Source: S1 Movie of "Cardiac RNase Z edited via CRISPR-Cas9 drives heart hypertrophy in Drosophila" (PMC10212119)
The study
The authors use CRISPR-Cas9 with three guide RNAs to remove RNase Z, a tRNA-processing enzyme linked to human cardiomyopathy, only in Drosophila heart muscle cells. They then examine heart structure and beating in larvae and adults.

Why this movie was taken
It is the control for the larval heart-function test. The animal is a third-instar larva, tinC-Cas9>gZ+: endogenous RNase Z is targeted in the heart, but a Cas9-resistant wild-type RNase Z transgene is supplied. The matching movie shows a larva without that transgene. Imaging is label-free optical coherence microscopy; grey level is backscattered light, with no fluorescent marker. The same transverse (xz) plane, around abdominal segment A7, is scanned repeatedly, with the dorsal side exposed to the imaging beam. Single panel. Acquisition was about 126 frames per second; the playback rate relative to real time is not stated. There is a scale bar, but its length is not given.

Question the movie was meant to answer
How does the heart lumen area change between full expansion (diastole) and full contraction (systole) in a control larva?

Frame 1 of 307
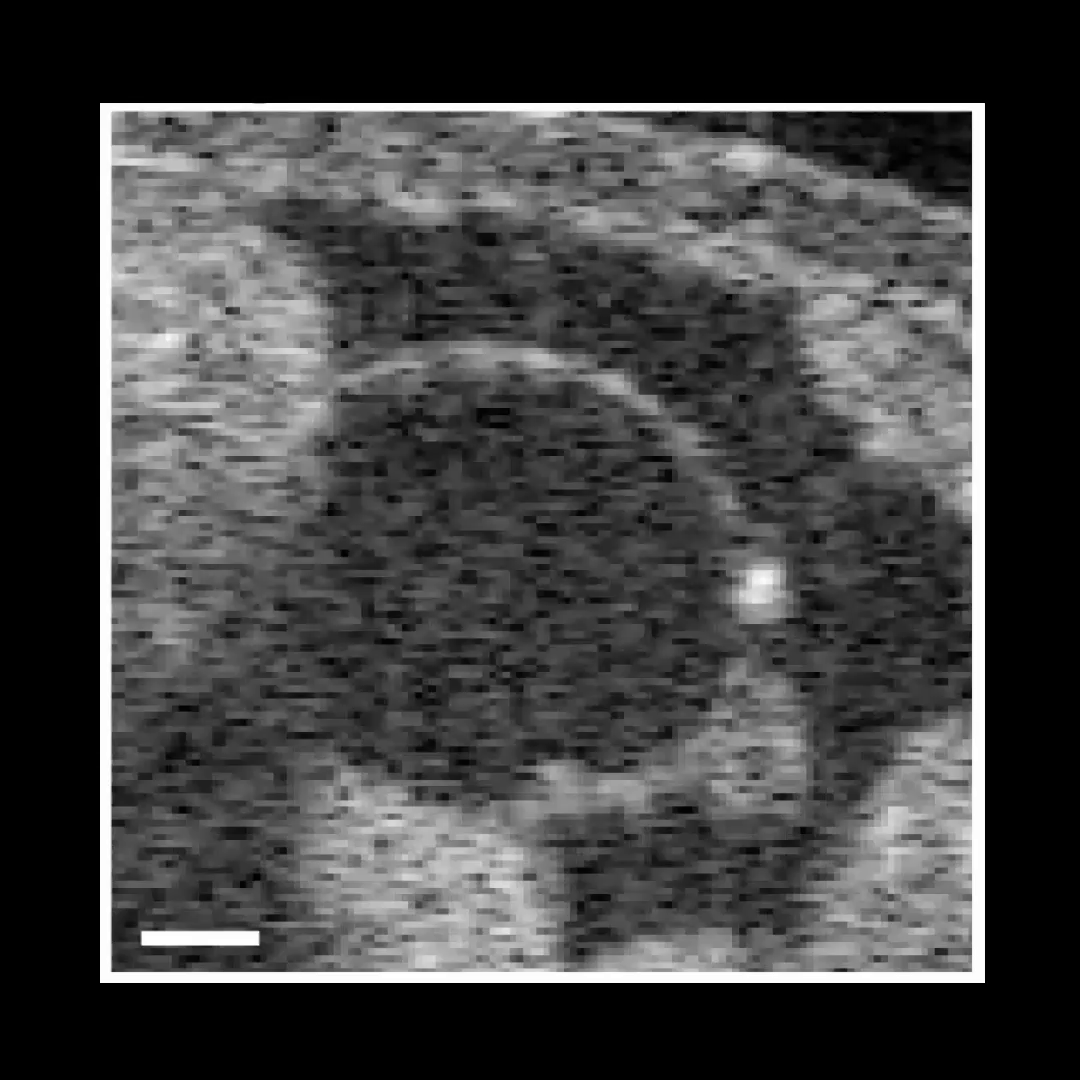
The larval heart lies relaxed, or nearly so, in this cross-section: a thin, smoothly arched wall encloses a wide, rounded lumen, as expected in diastole, though only later frames can show whether this is full expansion. The heart is a tube just beneath the dorsal body wall, and around A7 it forms the wide posterior chamber. In other work, paired cardiomyocytes form its single-layered wall, their contraction squeezes hemolymph forward, and alary muscles and other elastic attachments help reopen it so that hemolymph re-enters through the ostia.

Hemolymph scatters little light, so it looks dark both inside the lumen and in the body cavity around the tube. The strongly scattering lobes beside and below the heart are probably fat body, and the grainy mass against its ventrolateral wall may be a pericardial cell. The compact bright spot on the lateral wall could be a trachea cut across, but without a label this is uncertain.

RNase Z trims the 3′ ends of precursor tRNAs in nucleus and mitochondria, supporting the protein synthesis and respiration that beating muscle needs. Here the Cas9-resistant copy should preserve that function while the endogenous gene is targeted, so the coming beats test how far a rescued heart closes and refills.

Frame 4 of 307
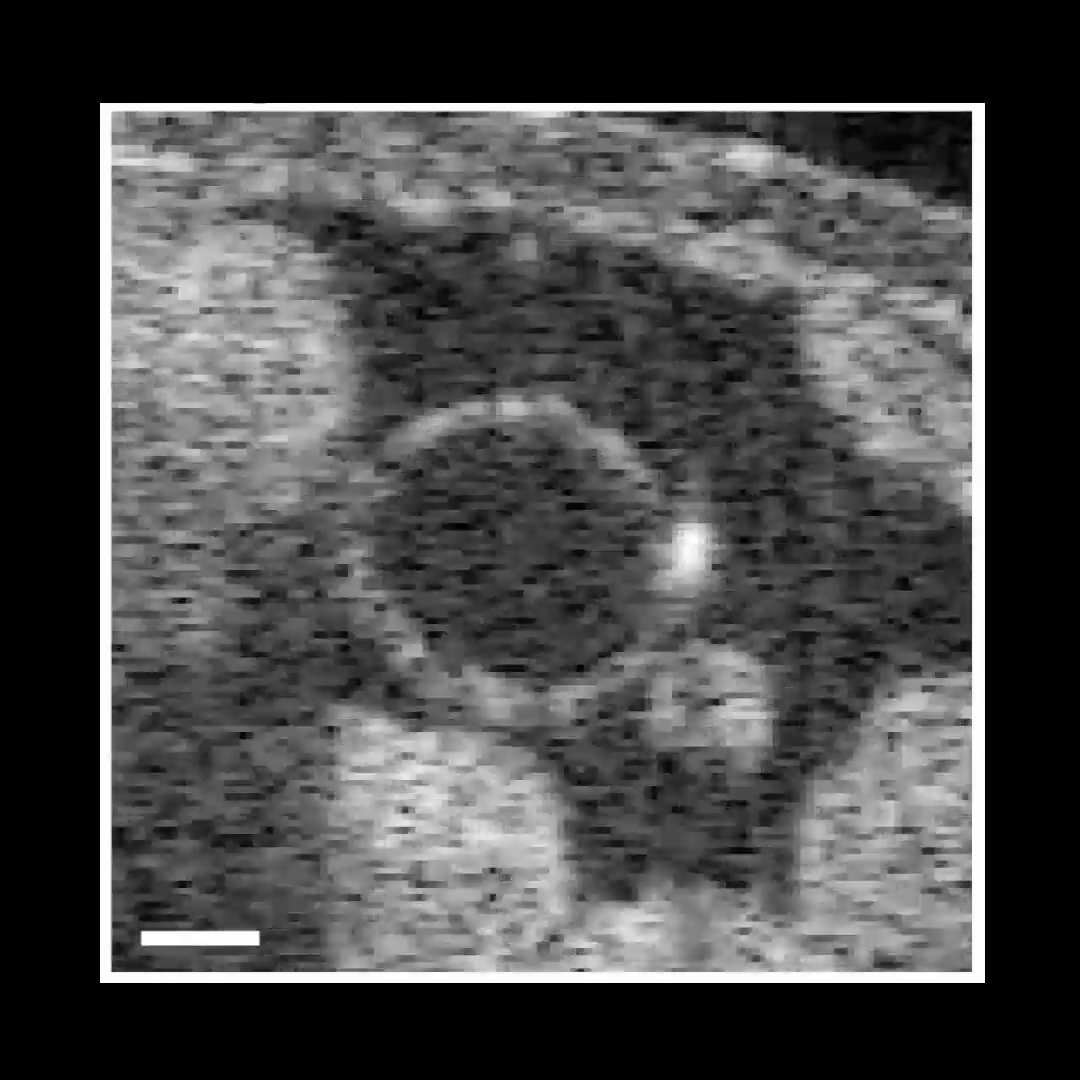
The heart is contracting: its cardiomyocytes shorten around the tube and squeeze the lumen to roughly a third of its earlier cross-sectional area. The roof descends while the floor and both sides move inward, and the dorsal body wall holds still, so this is active circumferential shortening and not the larva shifting. Closure starts gently and then accelerates, as expected if calcium entry and release progressively recruit myosin in circularly arranged myofibrils; that step is known from other work, not seen here.

The ventral wall pulls free of the neighbouring fat body and shows as a separate layer, while hemolymph space widens around the tube. The putative pericardial cell and the bright lateral structure both travel inward with the wall, so they are probably tethered to it. The cell also rounds up, probably because the distended heart had been stretching or flattening it. Hemolymph is presumably leaving along the tube, and elastic attachments are being stretched. The lumen remains open, so this may not yet be full systole.

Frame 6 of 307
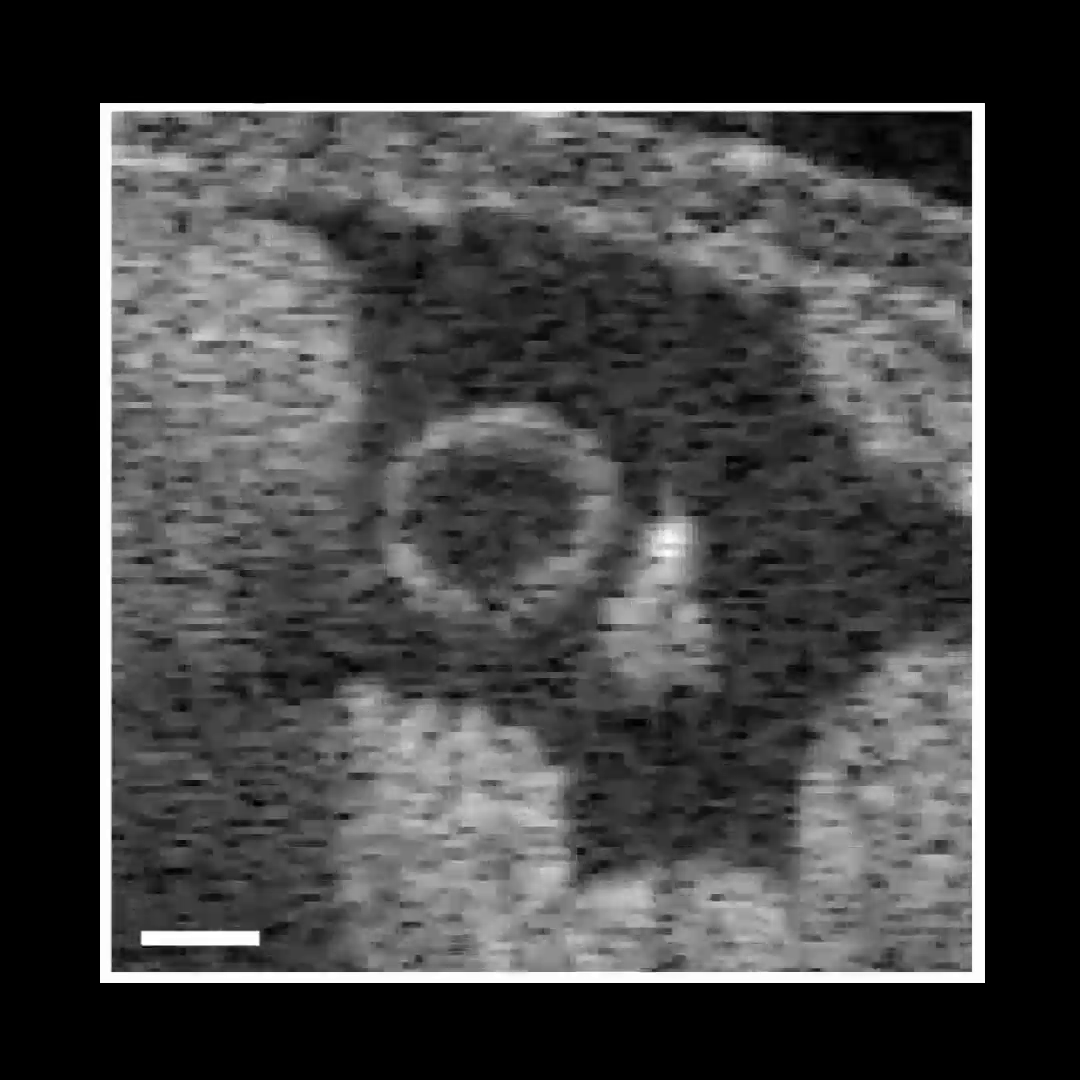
The cardiomyocytes carry systole further, cutting the lumen by eye to about a third of its area in the previous frame. Most of that loss comes in the first half of the interval, so closure is slowing, perhaps as the shortening myofibrils lose force or the thickening wall and stretched attachments resist them. The wall broadens into a thicker ring as it shortens, as expected of muscle that keeps its volume. Since the lumen is still open, full systole is not yet certain.

The roof now barely descends, while the floor lifts away from the fat body and the sides draw in. Dorsal attachments are probably holding the roof, so the tube closes toward its dorsal side.

The putative pericardial cell and the bright lateral structure follow inward but lag, and a hemolymph-filled cleft opens between them and the heart. My earlier idea of tethering therefore needs loosening: any connection is compliant, perhaps thin extracellular matrix strands too weakly scattering to see.

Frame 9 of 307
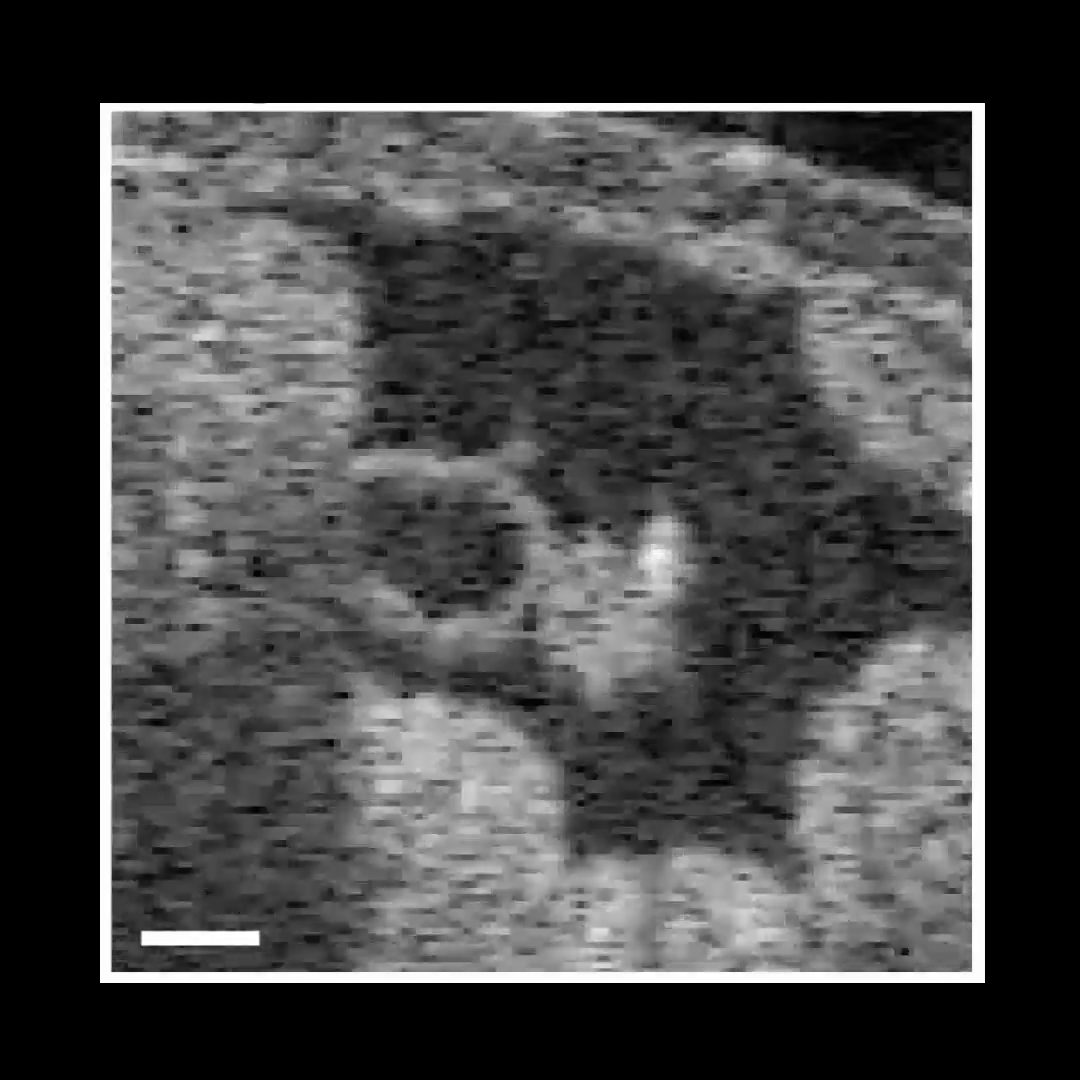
The cardiomyocytes close the tube a little further, then the heart stays near full systole while it shifts sideways and ventrally. The lumen is smallest early in the interval, at roughly two-thirds of its previous area by eye. It then seems to widen slightly, but its far wall blurs into the neighbouring lateral fat body, so this is not clear evidence of refilling. That missing wall could be an ostium, a steep wall scattering little light back, or simply contact with fat body.

The roof now descends and flattens as the whole tube moves, so my idea that dorsal attachments hold it in place is weakened. Uneven pull from alary muscles, or lengthwise shortening sliding a neighbouring stretch of heart into the plane, could explain the shift.

The putative pericardial cell abruptly broadens and closes the hemolymph cleft against the heart, while the bright structure hardly moves. Elastic recoil or tissue entering the plane are both plausible, so its identity remains uncertain.

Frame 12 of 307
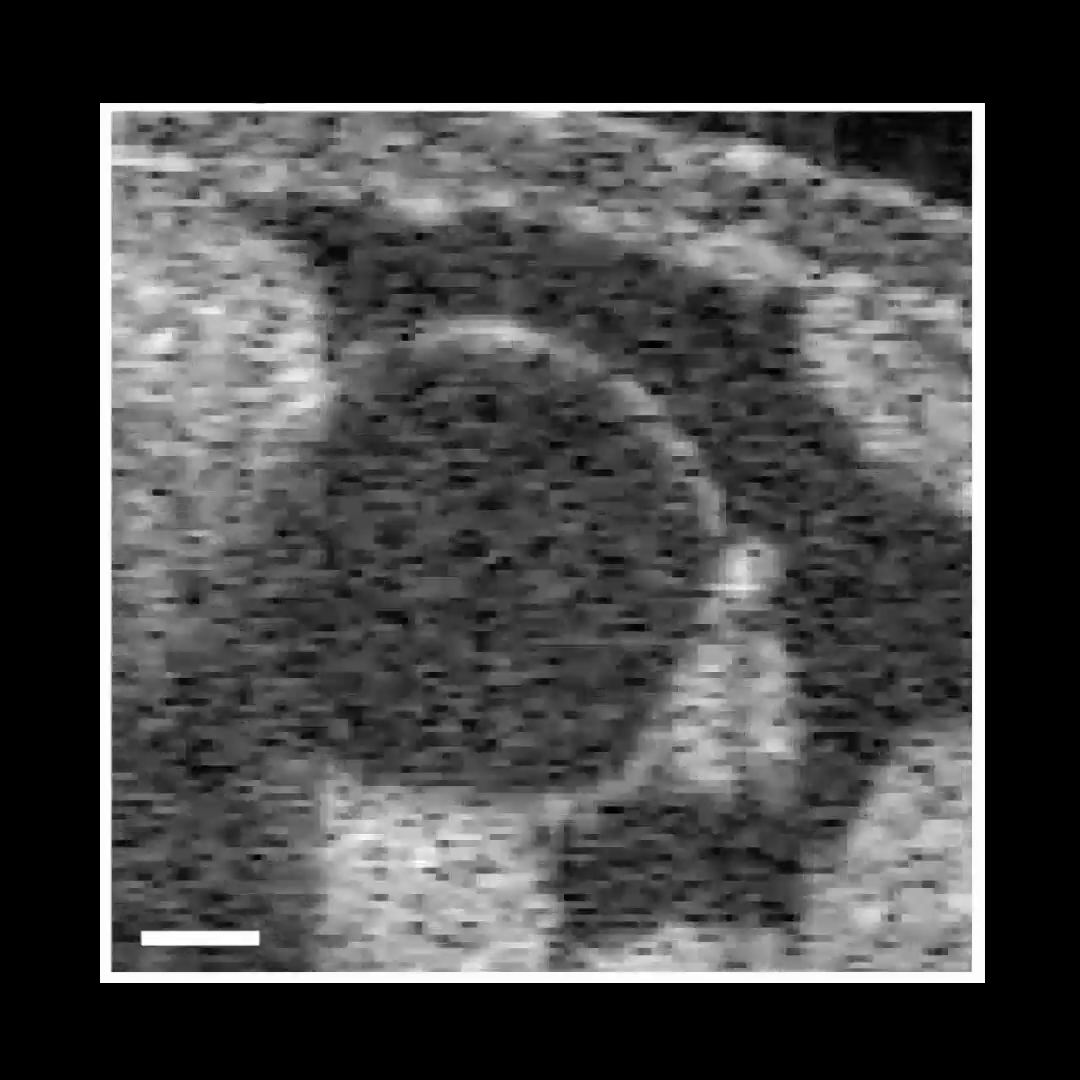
The heart snaps from systole into diastole as its cardiomyocytes relax. The lumen first stays small and flattens slightly, so its apparent widening in my last note was not refilling. Then it springs open to about two-thirds of its full area in a single frame step and gains the rest in the next, reaching roughly ten times its systolic area, although the wall beside the lateral fat body is poorly defined.

The muscle thins back to a fine arc as it lengthens. Such a fast start with little lead-in suggests that falling myosin force released energy stored in alary muscles and extracellular matrix during systole. That recoil would draw in hemolymph, probably through ostia outside this plane or along the tube. The dorsal body wall stays still, making a body-wall squeeze less likely.

The expanding floor dents the fat body beneath it, and deeper lobes move ventrally. The putative pericardial cell is pushed outward and lengthens along the wall, supporting the idea that distension flattens it.

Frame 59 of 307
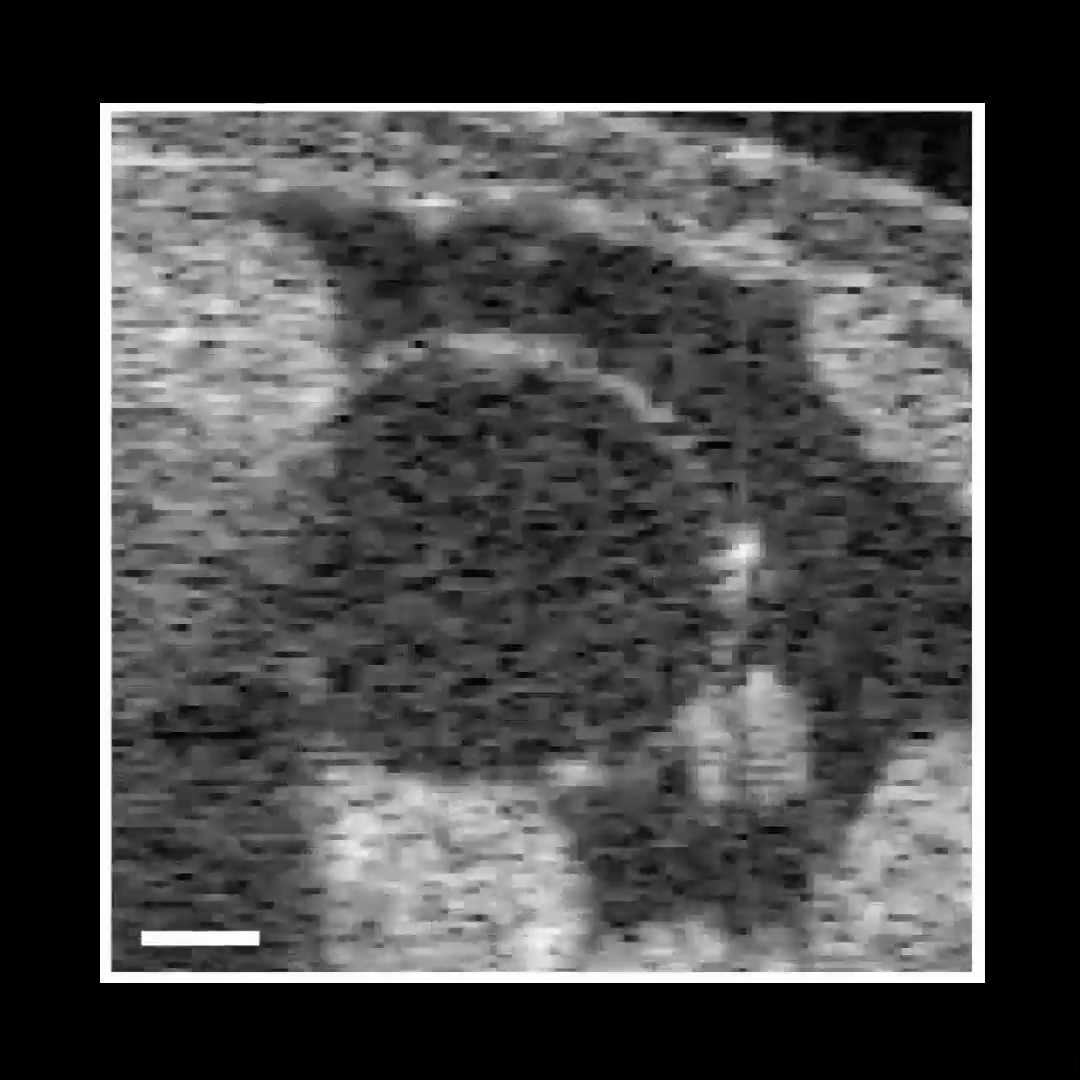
The heart keeps a steady, repeating beat after four more cycles, its ring still closing to about a tenth of its diastolic area and refilling to the same size. The slightly smaller lumen and less indented fat body now reflect a moment just past full expansion, with the next contraction beginning, so they are not evidence of weaker filling.

The cardiomyocytes first draw the tube into a small, thick-walled ring, then it flattens into a tilted slit before reopening within one or two frames. The sideways shift and flattening recur every beat, so they belong to the cardiac cycle. Lateral attachments may pull the tube wide as pressure falls, or lengthwise motion may bring a neighbouring stretch into the plane. The putative pericardial cell again changes outline abruptly as the ring nears its smallest, which favours through-plane motion over recoil alone. It also presses less broadly on the contracted heart from beat to beat, while the slit becomes narrower and clearer than in the first beat. The plane is therefore probably drifting slowly through the tissue.

Such repeatable closure and refilling fits preserved muscle function with the resistant RNase Z, though the comparison larva is needed to show that RNase Z is responsible.

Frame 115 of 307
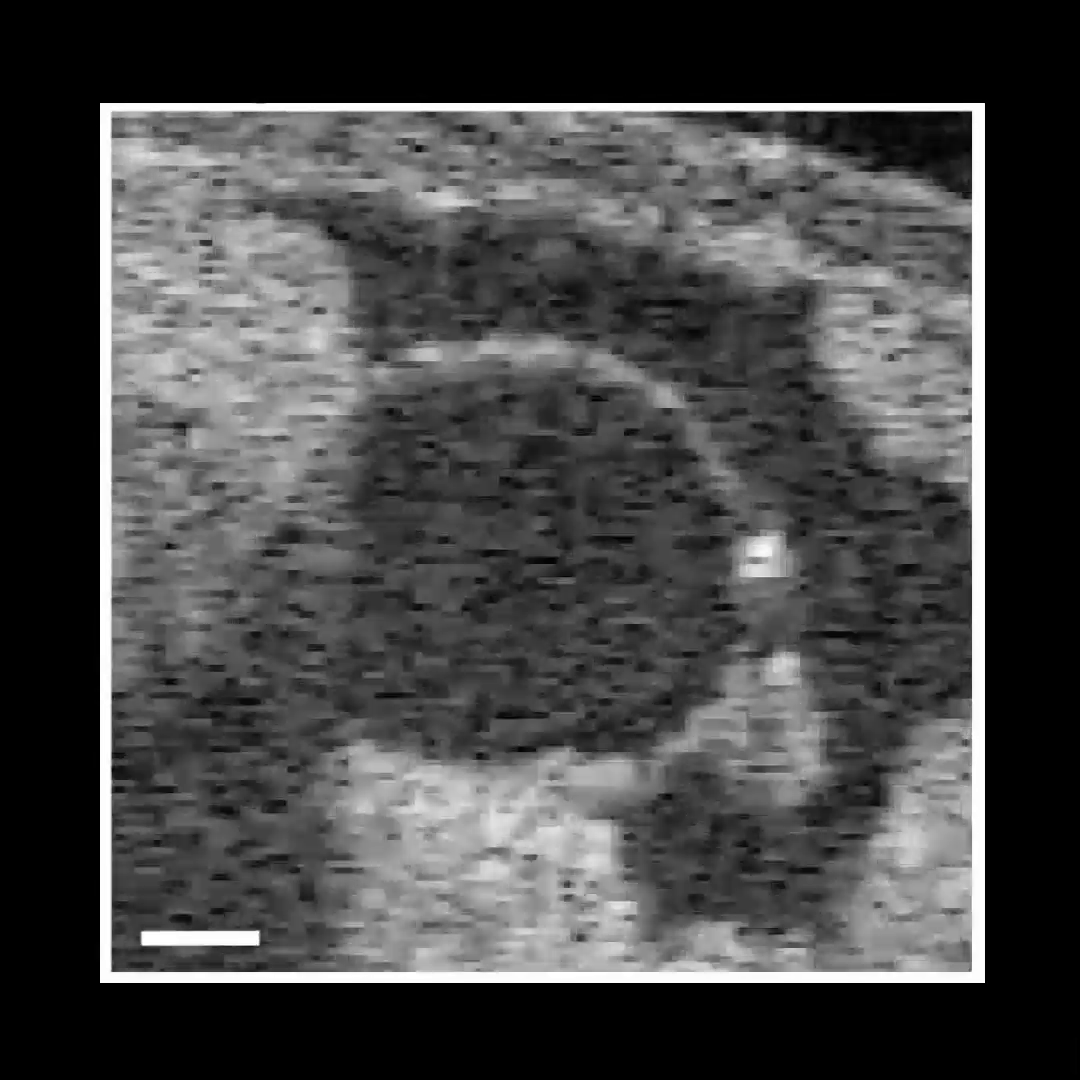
The heart holds the same stroke after five more beats: its cardiomyocytes again cut the lumen to a ring of just under a tenth of its diastolic area, and it refills to about the same size, with no sign of fatigue or lasting dilation. The ring then flattens into a slit with perhaps half that area, though its edges are indistinct.

Closing takes up about half the cycle and the tube then stays nearly shut for about four frames, while it reopens within a frame or two and stays wide only briefly. That asymmetry fits slower myosin-driven squeezing followed by stored elastic recoil.

In mid-systole the wall forms an unbroken ring clear of the lateral fat body, so its missing far side in diastole is probably steep wall or contact with fat body, which weakens my ostium idea. Tissue then appears beside the ring on that side just before it flattens, supporting either a lateral attachment or a neighbouring stretch of heart entering the plane. That fat body has also begun to lie closer to the heart, so the plane or the larva is still drifting slightly.

If every acquired scan were shown, the heart would beat about eleven times a second, much faster than the 4.4 per second of a resting larva in other work [PMC7324573], so scans were probably skipped.

